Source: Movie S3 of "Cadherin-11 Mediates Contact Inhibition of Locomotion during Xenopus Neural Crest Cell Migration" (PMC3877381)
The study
The authors graft labelled cranial neural crest (CNC) cells into Xenopus laevis embryos, and also culture CNC explants and single cells, to test what the cell-cell adhesion molecule Xenopus cadherin-11 (Xcad-11) does in their behaviour.

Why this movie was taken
It is one of a set of time-lapses of grafts under different treatments. Here the grafted cells carry dn-Xcad-11, a dominant negative form with mutations in the homophilic binding region, designed to block Xcad-11 adhesive function. The grafted cells also carry GAP43-GFP (green, cell membranes) and H2B-mCherry (red, nuclei). Single panel, spinning disc confocal, 10x air objective, lateral view, anterior to the left and dorsal to the top. Filmed from stage 19 to stage 26, one image every 10 min; the printed clock, read as hours:minutes, runs from 00:00 to 14:50. Scale bar 100 µm.

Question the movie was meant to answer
How do grafted CNC cells expressing dn-Xcad-11 behave in the embryo over this period, and where are they found at the end?

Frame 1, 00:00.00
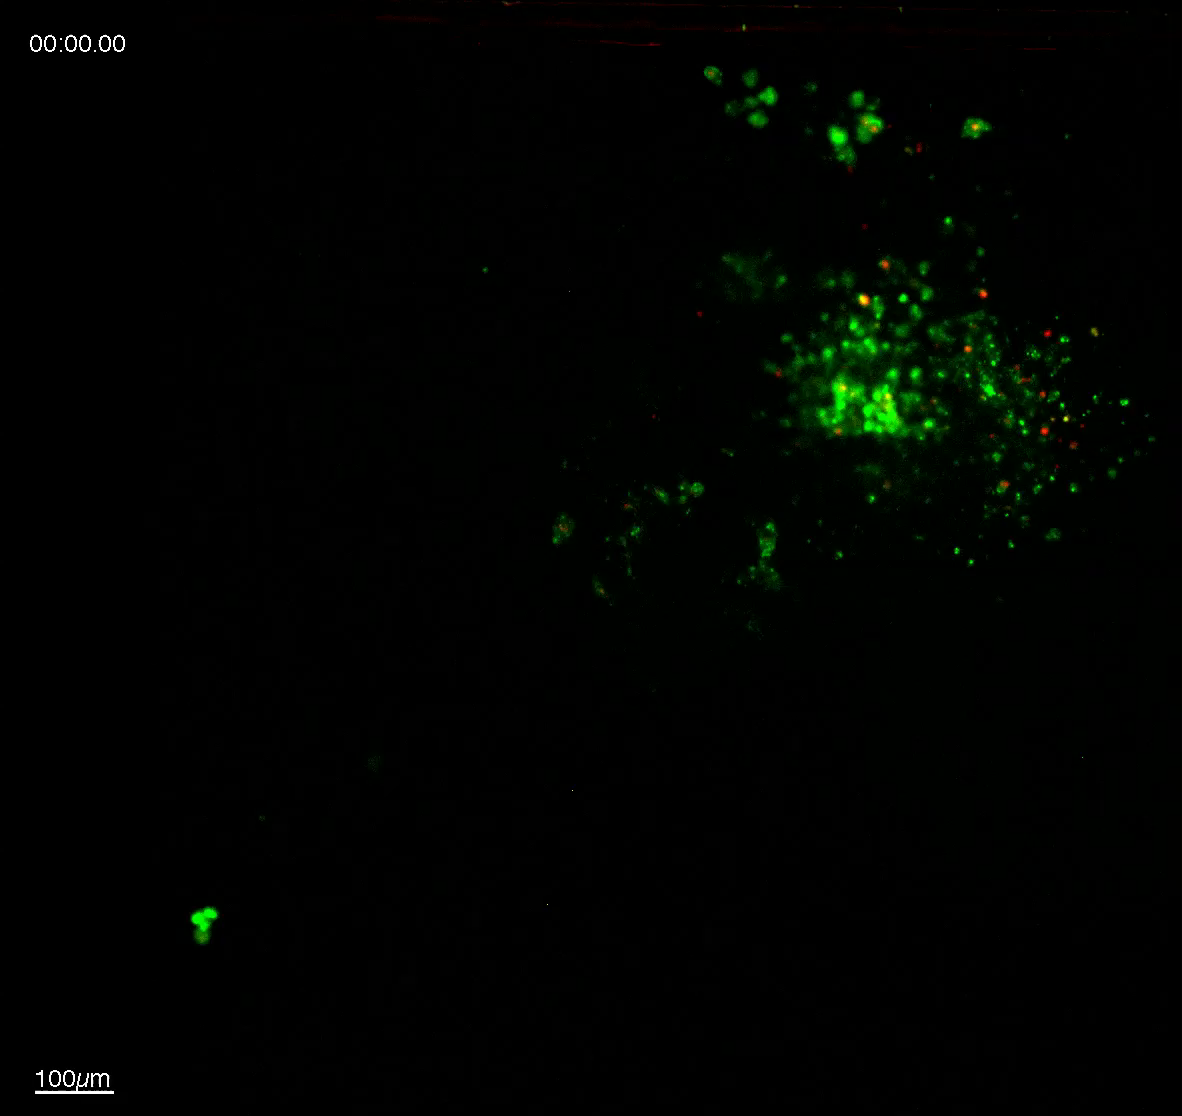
Cranial neural crest cells arise at the border of the neural plate and normally leave it around this stage as cohesive streams, moving ventrally into the pharyngeal arches, where they form much of the facial cartilage. To migrate, they must loosen their contacts enough to advance yet keep enough adhesion to steer one another. Cadherin-11 works at these contacts: its extracellular domain binds cadherin on neighbouring cells, and replacing it with forms that lack the homophilic site inhibits crest migration in Xenopus [PMC5708760]. Here the grafted cells carry dn-Xcad-11, mutated in that region, so the movie asks how crest behaves when this adhesion is impaired. Only grafted cells are labelled; the host is dark.

This opening image cannot be read as stage 19: despite its 00:00 clock it repeats the movie's last image, so it shows the end state and gives no starting position. In it most of the graft is a dense core roughly 200 µm across, in which GAP43-GFP marks crowded, rounded cells. Separate cells lie dorsal to it, small puncta, perhaps fragments of damaged cells, spread posteriorly, and a few dim cells lie anteroventrally. H2B-mCherry shows few clear nuclei, so individual cells are hard to count. No ordered streams are evident.

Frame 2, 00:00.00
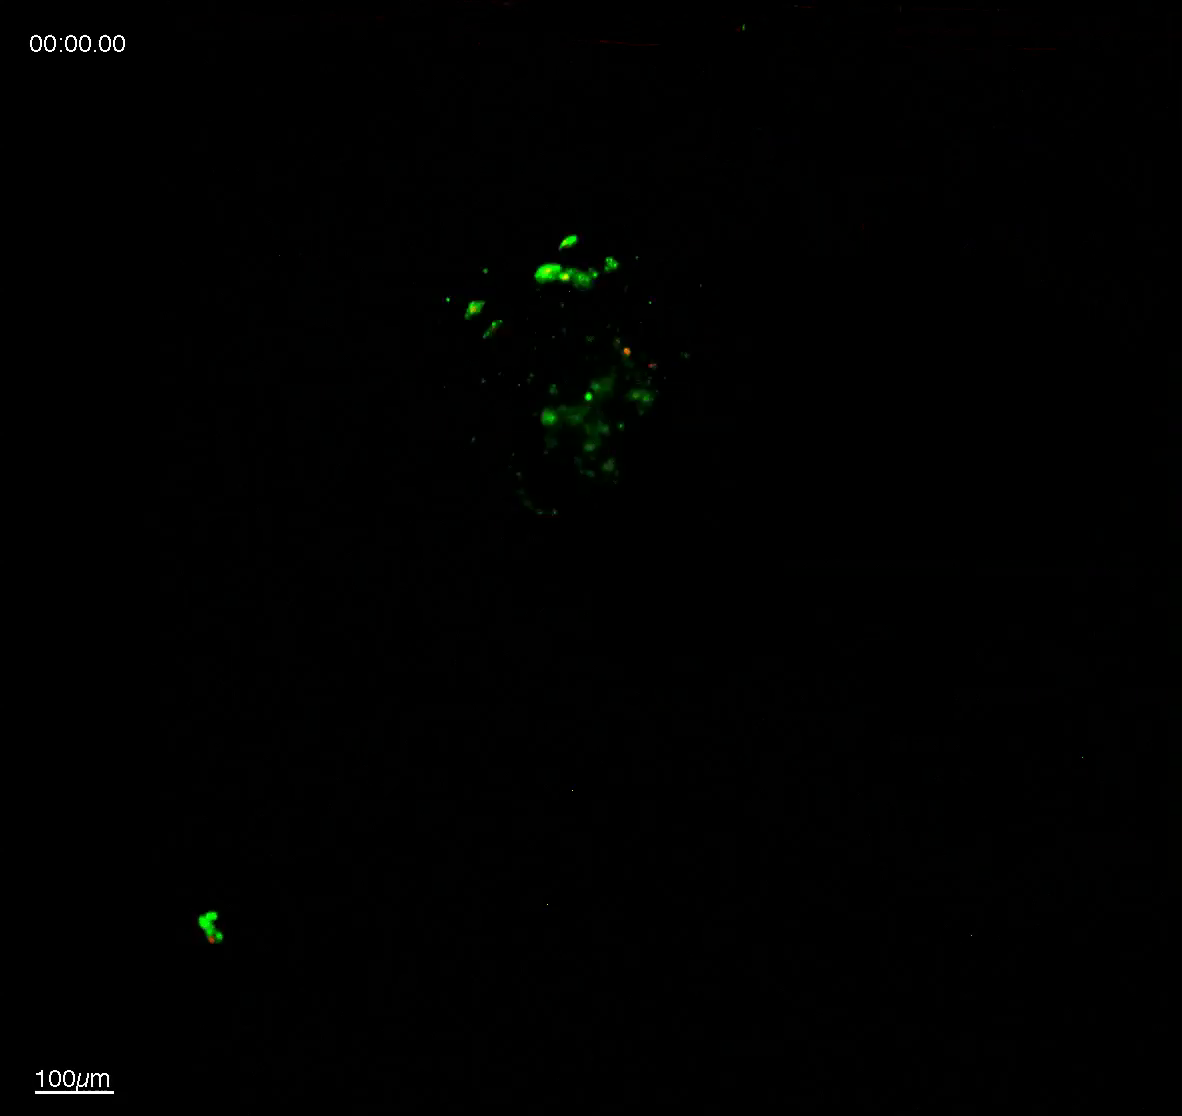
This second 00:00 image is the usable start of the movie, with the grafted crest still gathered as one small population near its graft site. The opening image is a copy of the last one, so the jump between the two is neither migration nor cell loss. The small ventral, anterior cell cluster stays almost in place in both, perhaps as loose cells outside the embryo.

The main mass appears as a faint, blurred GAP43-GFP patch about 150 µm across, perhaps deeper in the tissue, with brighter cells dorsal and anterior to it, several of them elongated. Elongation fits cells in contact with a substrate, but no movement can be scored yet. Only a few dim specks lie just ventral to the patch. No ventral streams are visible, as expected this early, and the effect of dn-Xcad-11 remains open.

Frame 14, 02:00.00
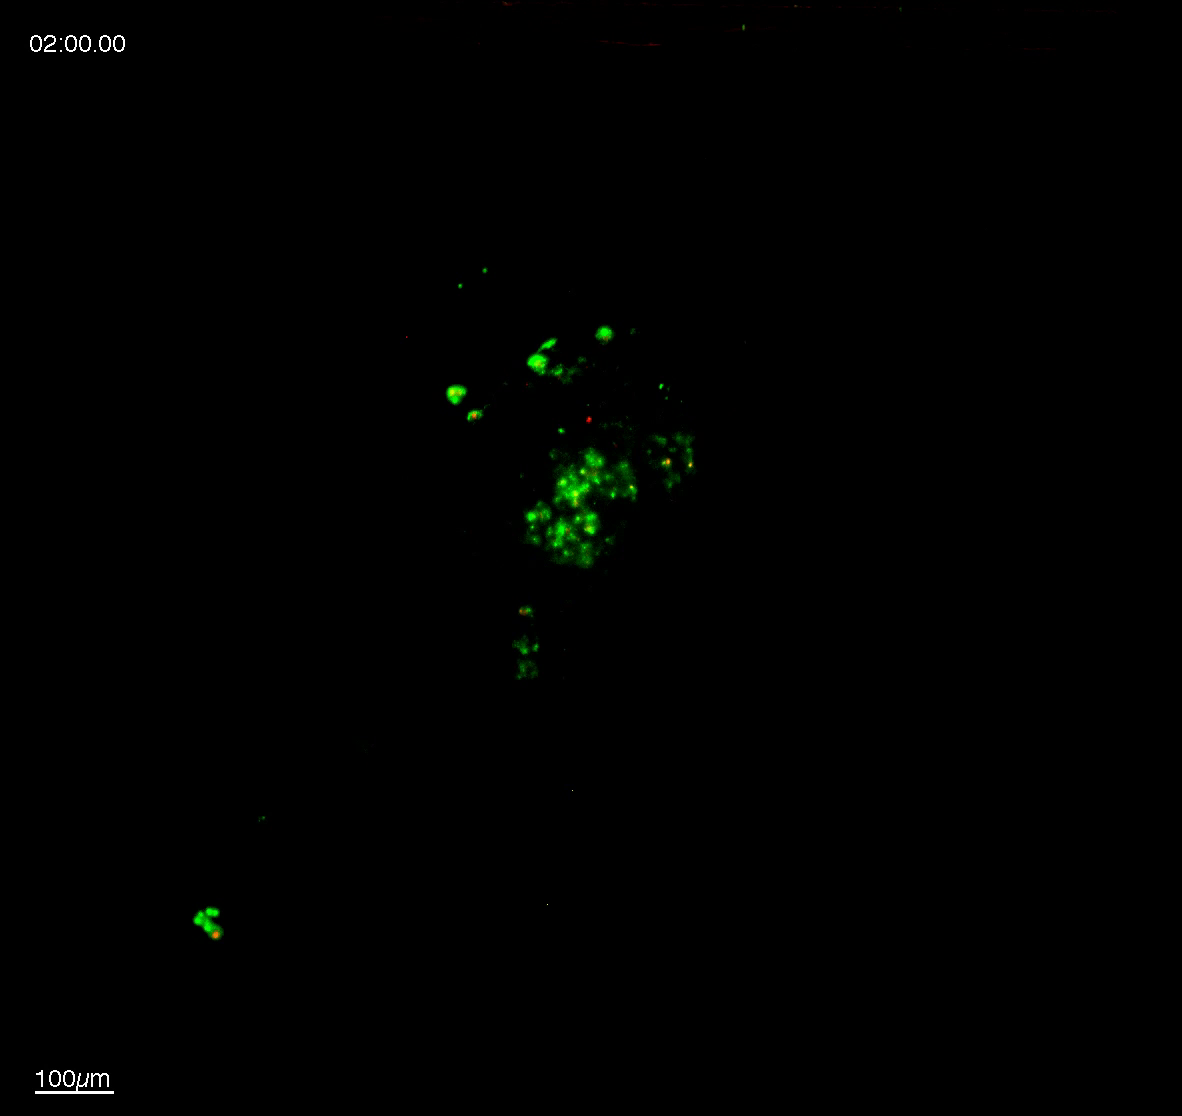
A few grafted crest cells are now probably advancing ventrally, while most of the graft stays together. Much of the apparent migration is movement of the whole embryo: the dorsal cells, the H2B-mCherry-bright spot and the main mass all shift ventrally, by roughly 85 to 125 µm, fastest in the first 80 min. The anteroventral cluster stays nearly fixed, supporting the idea that it lies outside the embryo.

Against that shared drift, a small ventral group separates from the dorsal cells by about 40 µm between 00:40 and 02:00, consistent with active migration, though tissue stretching could contribute. The main mass keeps its distance from the dorsal cells, so dn-Xcad-11 has not scattered it. Its GAP43-GFP outlines sharpen and a posterior group becomes clearer, probably because tissue enters focus. The dorsal cells remain stranded and several are now round, which weakens my earlier suggestion that they were attached and spreading. Without a control, none of this can be assigned to lost cadherin adhesion.

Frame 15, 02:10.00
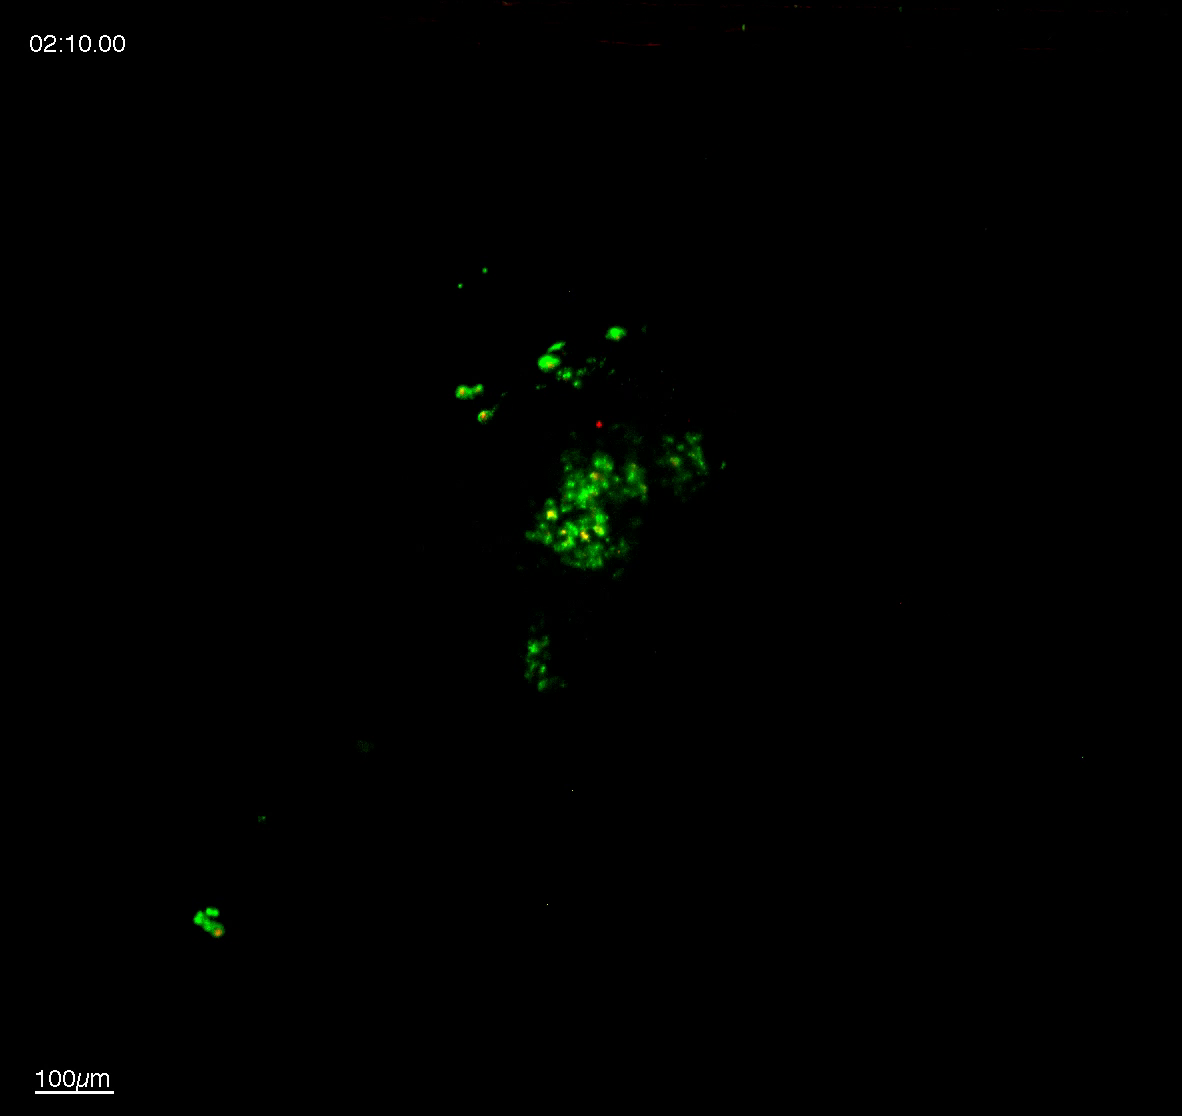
The grafted crest barely rearranges in these 10 min. The main mass, posterior group, ventral cells and most dorsal cells all shift posteriorly by about 15 µm, which is embryo movement or tissue drift, not migration. The anteroventral cluster stays put, as do two dorsal puncta, so those puncta are probably outside the embryo too.

The ventral cells, three separate clumps before, now form one elongated group, still some 70 µm from the main mass. Its leading end gains no more than a few micrometres on the graft, so this interval adds little evidence for active ventral advance. The uppermost, H2B-mCherry-marked cell is no longer distinct; it may have joined the group or left focus. The main mass stays together, and its few brighter nuclei probably reflect a changed focal plane.

Several dorsal cells lengthen and one of the anterior pair becomes two-lobed, so their rounding at 02:00 was not a lasting state, though movement during acquisition could exaggerate these shapes.

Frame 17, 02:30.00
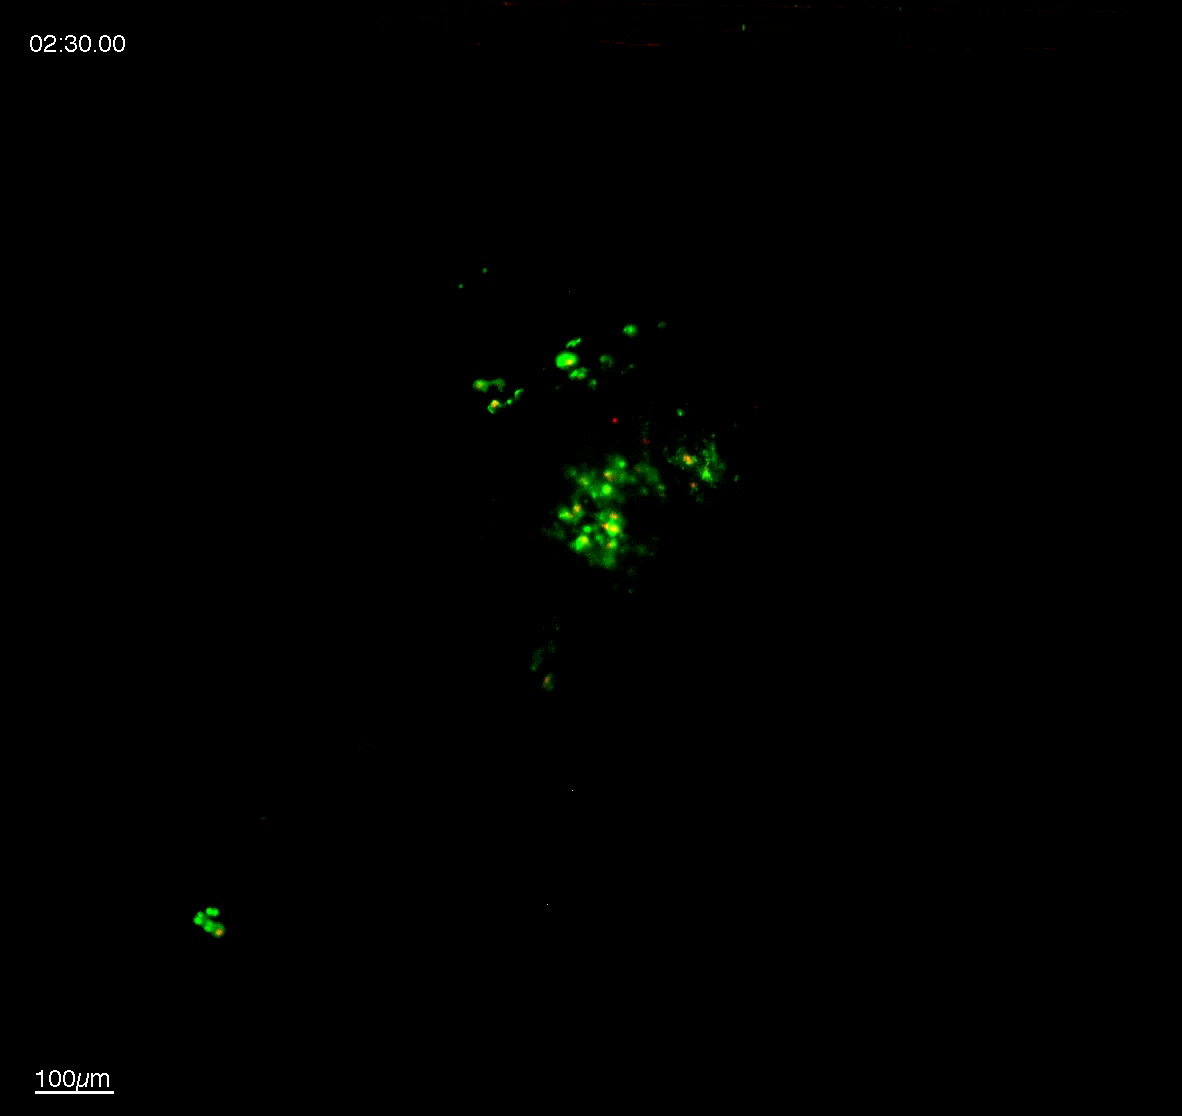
The grafted crest still makes no clear ventral advance, and most of its displacement is the embryo turning and drifting. The dorsal cells, the H2B-mCherry-bright spot and the main mass move posteriorly by about 15 to 25 µm, the ventral group by less than 10 µm, while the anterior pair rises about 10 µm. A tilt of a few degrees added to the drift would explain this without active migration.

The ventral group loses GAP43-GFP signal and breaks into a few dim pieces, so it has probably left the focal plane; cell loss cannot be excluded. At 02:20 a brighter display shows haze around the main mass, so its apparent edge underestimates the graft, with dimmer, perhaps deeper cells beyond it.

The main mass remains together. The lower cell of the anterior pair bears a thin, beaded extension toward the dorsal cells, about 40 µm long. This could be a protrusion, a retraction fibre or fragments of a damaged cell.

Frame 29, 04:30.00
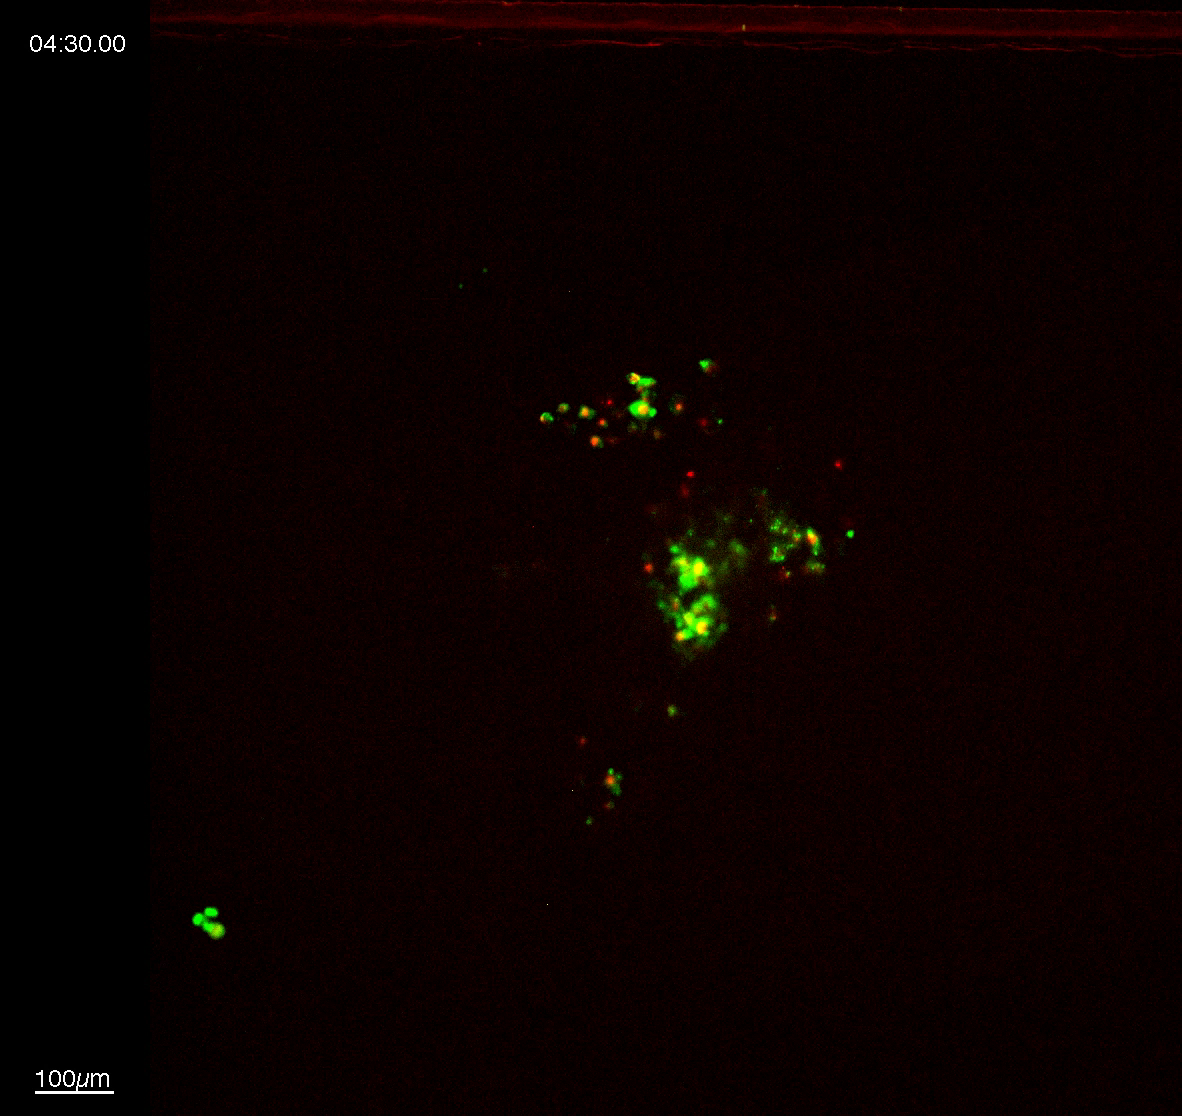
A small group of grafted crest cells is now advancing ventrally, while most of the graft lags behind as a cohesive mass. The embryo keeps drifting: the dorsal cells and the H2B-mCherry-bright spot move about 100 µm posteriorly and 65 µm ventrally. The ventral group moves about 150 µm ventrally, widening its gap to the dorsal cells by roughly 90 µm, almost all after 03:10. This sustained gain strengthens the case for active migration, and the group's return rules out wholesale cell loss.

The main mass gains only about 40 µm on the dorsal cells. Because displacement grows ventrally, dorsoventral tissue stretching could contribute to both gains. The mass passes through a ring-like arrangement and narrows into two lobes; rearrangement or a changed focal plane could cause this. A single labelled cell lies between it and the ventral group, origin unclear.

The beaded "extension" at 02:30 was probably separate cells or fragments, since a row of distinct bodies, several with nuclei, now occupies that region. Stronger H2B-mCherry display explains some newly visible nuclei.

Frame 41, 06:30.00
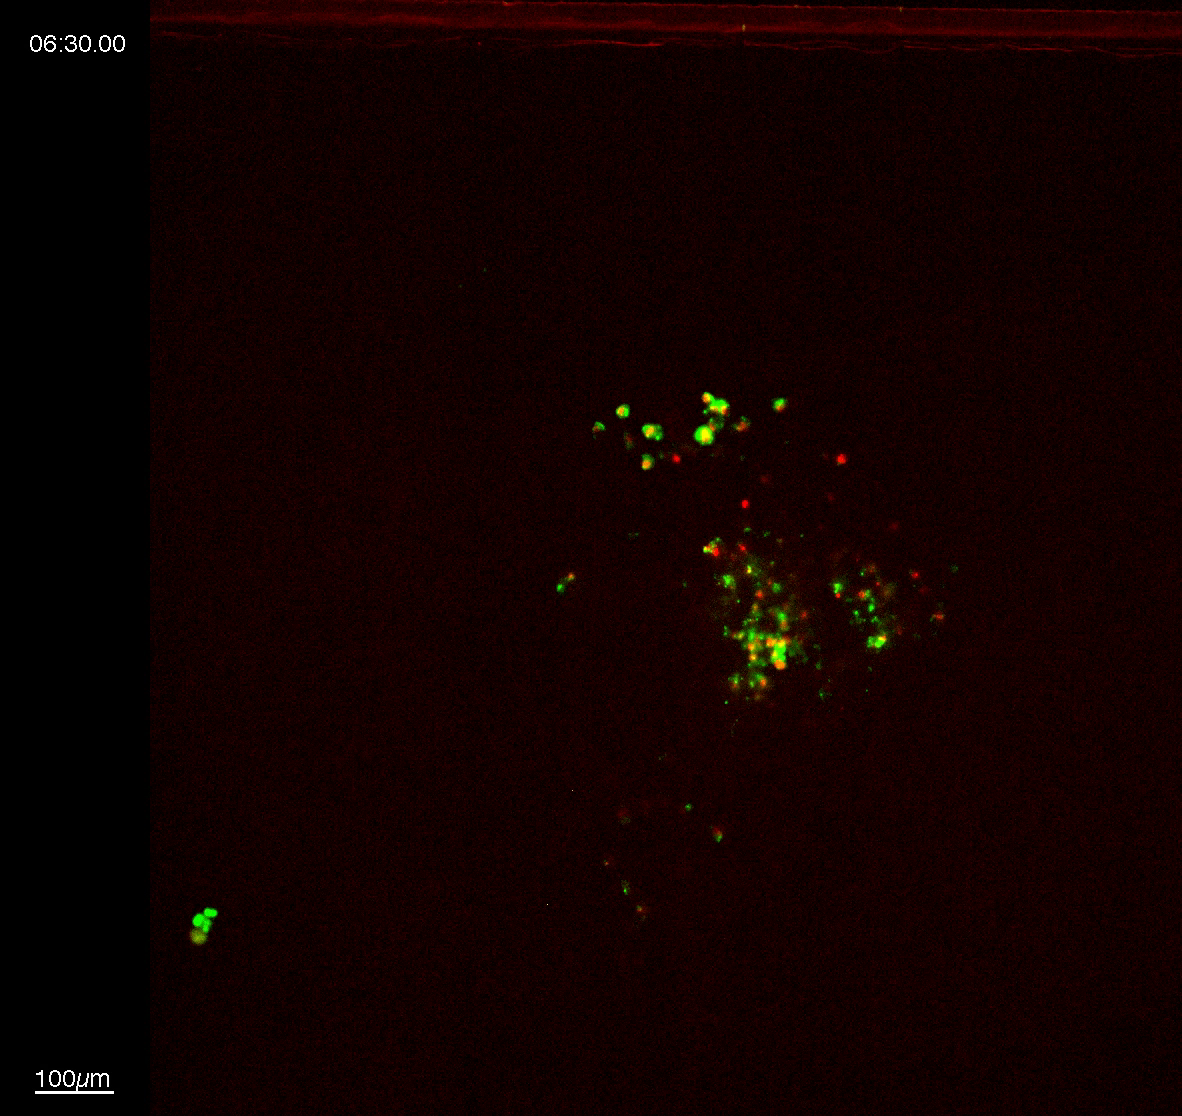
The main mass of grafted crest is spreading along the dorsoventral axis rather than leaving as a stream, and a few ventral cells remain ahead of it. The dorsal cells and H2B-mCherry-bright spot drift about 75 µm posteriorly and 35 µm ventrally, fastest early on. Against them, the mass's ventral edge gains roughly 30 µm while its dorsal part lags, so it lengthens from about 150 to 200 µm. The posterior group gains about 50 µm. Limited migration or tissue stretching could explain both.

The mass's separate nuclei and GAP43-GFP puncta sharpen abruptly by 06:30, so focus probably contributes to its looser look, and weaker cohesion is not shown.

The ventral group is now several dim, scattered cells. Its lowest cells lie some 80 µm farther from the dorsal cells, mostly gained by 05:10, but fading makes identities uncertain. A small anterior pair appears at 04:50 where faint signal already lay, so it probably entered focus; it then mainly follows the drift.

